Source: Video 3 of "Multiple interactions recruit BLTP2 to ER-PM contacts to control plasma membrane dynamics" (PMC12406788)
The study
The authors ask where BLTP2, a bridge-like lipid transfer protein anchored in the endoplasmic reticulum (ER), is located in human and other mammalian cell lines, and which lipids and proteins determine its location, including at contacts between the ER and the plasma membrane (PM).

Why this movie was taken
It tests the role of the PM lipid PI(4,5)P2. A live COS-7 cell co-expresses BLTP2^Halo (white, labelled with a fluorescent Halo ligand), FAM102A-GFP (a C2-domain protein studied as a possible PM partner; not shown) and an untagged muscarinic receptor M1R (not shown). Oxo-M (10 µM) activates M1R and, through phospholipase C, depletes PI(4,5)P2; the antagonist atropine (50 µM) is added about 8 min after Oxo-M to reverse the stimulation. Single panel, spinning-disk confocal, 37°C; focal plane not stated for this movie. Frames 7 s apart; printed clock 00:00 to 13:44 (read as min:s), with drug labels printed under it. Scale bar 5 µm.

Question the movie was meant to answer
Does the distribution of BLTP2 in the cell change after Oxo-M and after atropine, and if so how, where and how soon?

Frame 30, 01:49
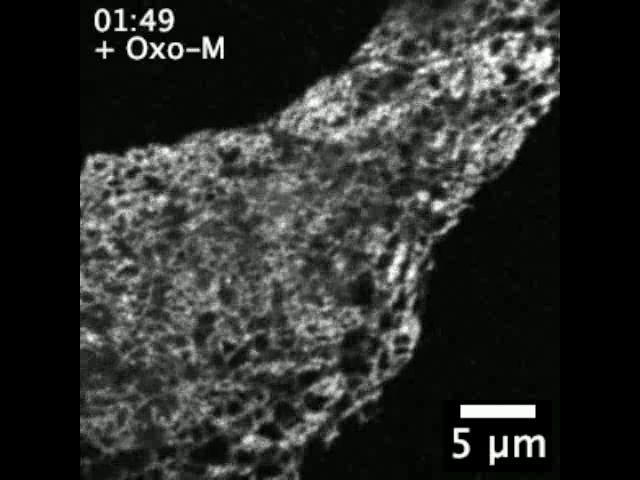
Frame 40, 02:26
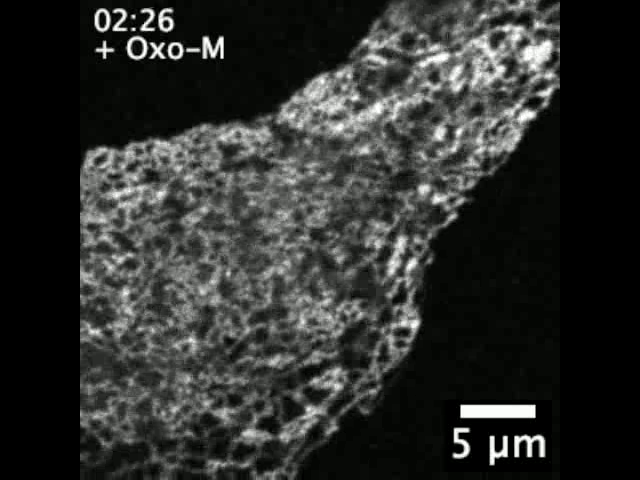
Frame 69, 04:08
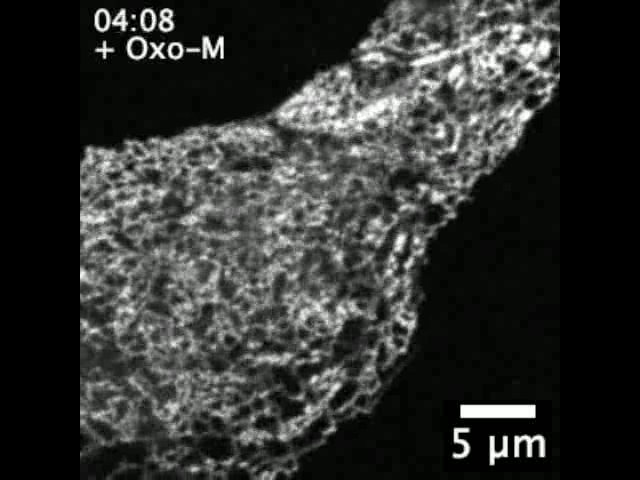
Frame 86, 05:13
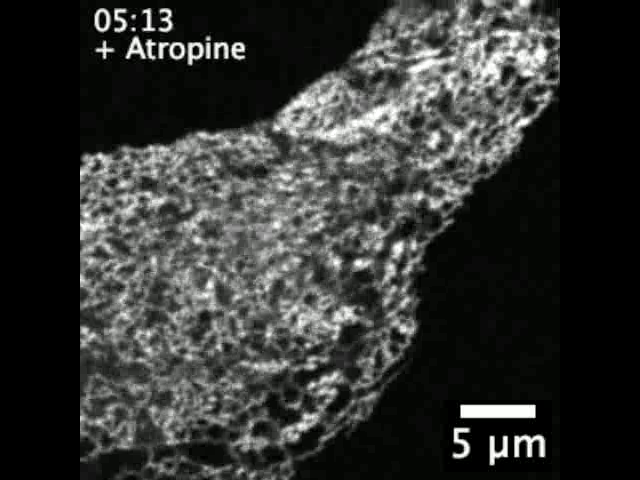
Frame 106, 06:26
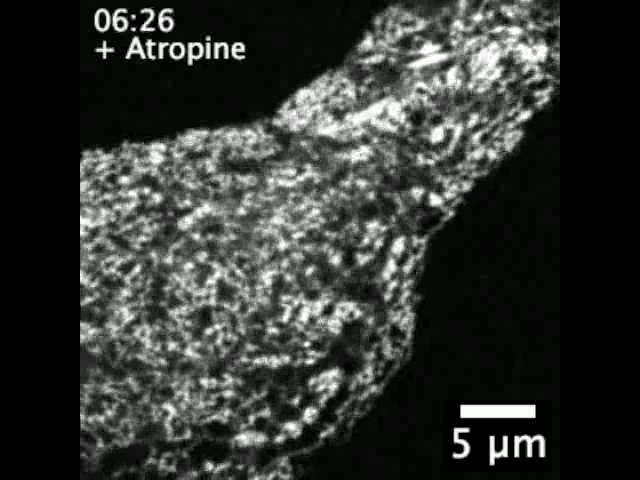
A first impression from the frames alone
The footprint of the largest plaque survives the release of BLTP2. Seen: the solid baseline plaque turns lacy after Oxo-M, but its wedge outline, its sharp dark border with the body and the brighter band along it stay recognisable through the whole depleted period. The same area then becomes the strongest patch area after atropine. Inference: BLTP2 lost its hold, yet the underlying ER stayed denser or flatter there. Something other than BLTP2 and PI(4,5)P2 may therefore define the domain, such as PI(4,5)P2-insensitive tethers, actin bundles along the border, or a ridge or overlap in the cell. This separates a lasting cortical ER platform from reversible BLTP2 loading onto it.

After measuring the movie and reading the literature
Big contact patch fades but keeps its outline
When a plasma membrane lipid is depleted, the largest patch of the lipid-transfer protein BLTP2 breaks into a net yet stays brighter than its surroundings, as do all the other measured patches in this cell but few in the one comparable cell; the movie cannot show whether leftover BLTP2 or extra ER is the reason.

The tests that would settle the cause, an ER marker, a membrane or actin marker and a z-stack, cannot be run on this single BLTP2 channel. What follows is what is seen, in one cell, and one comparison cell.

The movie asks whether BLTP2 leaves ER-plasma membrane contacts when PI(4,5)P2 is depleted. It does: solid patches turn into an ER-like net after Oxo-M and patches form again after atropine, as the paper states for this same cell in Fig. 5G.

The first reader saw that the largest patch, a wedge with a bright band, keeps its outline while depleted. That is true. The wedge is 2.18 times as bright as the cell body before, 1.62 times during and 1.64 times late, and the border step stays within 4 px in 9 of 9 sampled frames. Clipped baseline pixels (27-33%) make the retention look larger than it is.

The wedge is not exceptional. Registered on the cell outline alone, 19 of 19 patches keep more than 0.2 of their excess over nearby ER, median 0.45; the wedge with its band keeps 0.39.

The comparison cell, Video 4 with FAM102B, is different: 2 of 8 patches keep more than 0.2, median 0.14. All 8 then rise again, and the late map follows the baseline map (partial r 0.85), with almost nothing added by the depleted map (0.06). Patches can thus return to a site without a visible ER platform.

In the main cell the evidence is mixed. The depleted map does help predict the late map (partial r 0.45), which favours a lasting platform. But only 8 of 19 patches gain contrast after atropine, which fits neither preferential reloading onto a platform nor a simple refilling of the old sites. The wedge ratio is nearly flat from frame 41 to 97, which speaks against release that is merely slow. Its ER is no less mobile than in the arm.

The inference that BLTP2 let go while dense ER stayed therefore cannot be judged: BLTP2 is both tether and only ER label. I favour incomplete release plus local geometry, at about 55%. A fold at the border is not excluded.

A FAM102A/FAM102B difference is a lead, supported by the non-binding mutant being mildly raised at patches in Fig. 4K and flat in S3D, but it rests on one cell each. Proteins that stay at the cortex through Oxo-M are known (GRAMD1a, PMC5823543). A real but modest observation.

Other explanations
1. Reader's view: lasting dense or flat ER platform independent of BLTP2 and PI(4,5)P2 (about 20%). For: filled-in mesh; in this cell the depleted map adds to prediction of the late map after allowing for baseline (partial r 0.45); Fig. 4K (FAM102A) shows the non-binding mutant mildly raised at patches, read by eye. Against: in Video 4 the depleted map adds almost nothing (partial r 0.06) while baseline predicts the late map strongly (0.85), and 8 of 8 patches rise again, so return to a site there does not need a visible ER platform; the Fig. S3D (FAM102B) mutant is flat; in the main cell the footprint does not refill preferentially (8 of 19).
2. Fold, ridge or overlap of cells at the border (about 15%; may coexist). For: fixed sharp line starting at a notch in the edge. Against: both sides drift together to within about 3 px through frame 131 (about 4 px at frame 161). No z-stack, so not excluded.
3. Actin bundle or adhesion as sole cause (about 5%). For: dark lanes reappear in place in Video 4. Against: no marker.
4. Drift, bleaching or display artefact (about 5%). Against: survives registration and shifted-mask null. For: display clipping does inflate retention, and Videos 3 and 4 may be scaled differently.

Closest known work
Nearest: PMC5823543 (opened in passages): Oxo-M with M1R reversibly releases GRAMD2a from the cortex while GRAMD1a stays. Same: some ER-PM contact proteins stay at the cortex under this treatment. Differs: other proteins, no patch followed through release. What is left as new: only the measured residue of BLTP2 patches in one cell.
PMC12406788 (source, opened): same cell, release and return, no residue measured.
PMC10917420 (opened in passages): ventral contacts barely move, persist generally over 10 min and are anchored at focal adhesions by VAPA. Differs: no lipid depletion.
PMC11236710 (opened in passages): flattened ER favours large stable contacts. Differs: migrating RPE-1 cells, MAPPER.
PMC10445746 (opened in passages): PI(4,5)P2 depletion frees tubbyCT slightly less from E-Syt3-rich junctions than from bulk membrane. Differs: soluble probe.
PMC11839039 (preprint) and PMC12270902: search abstracts only. PMC3716012: not available.

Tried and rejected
Wedge as uniquely resistant: rejected, just under the patch median.
Drift as the cause: rejected.
Wedge ER immobilised: no support.
Corrected since the first draft: unregistered maps gave no site memory in this movie (partial r about 0); silhouette registration gives 0.42, so that negative was due to drift. Video 4 site memory rises from 0.70 to 0.85.
Late values from sequential registration in a check were discarded because its sideways shift disagreed with tracking and drifted; depleted-period values agree.
Fixed-ROI value for the lower arm patch discarded, drift carried it out of the cell. First tracking script failed.

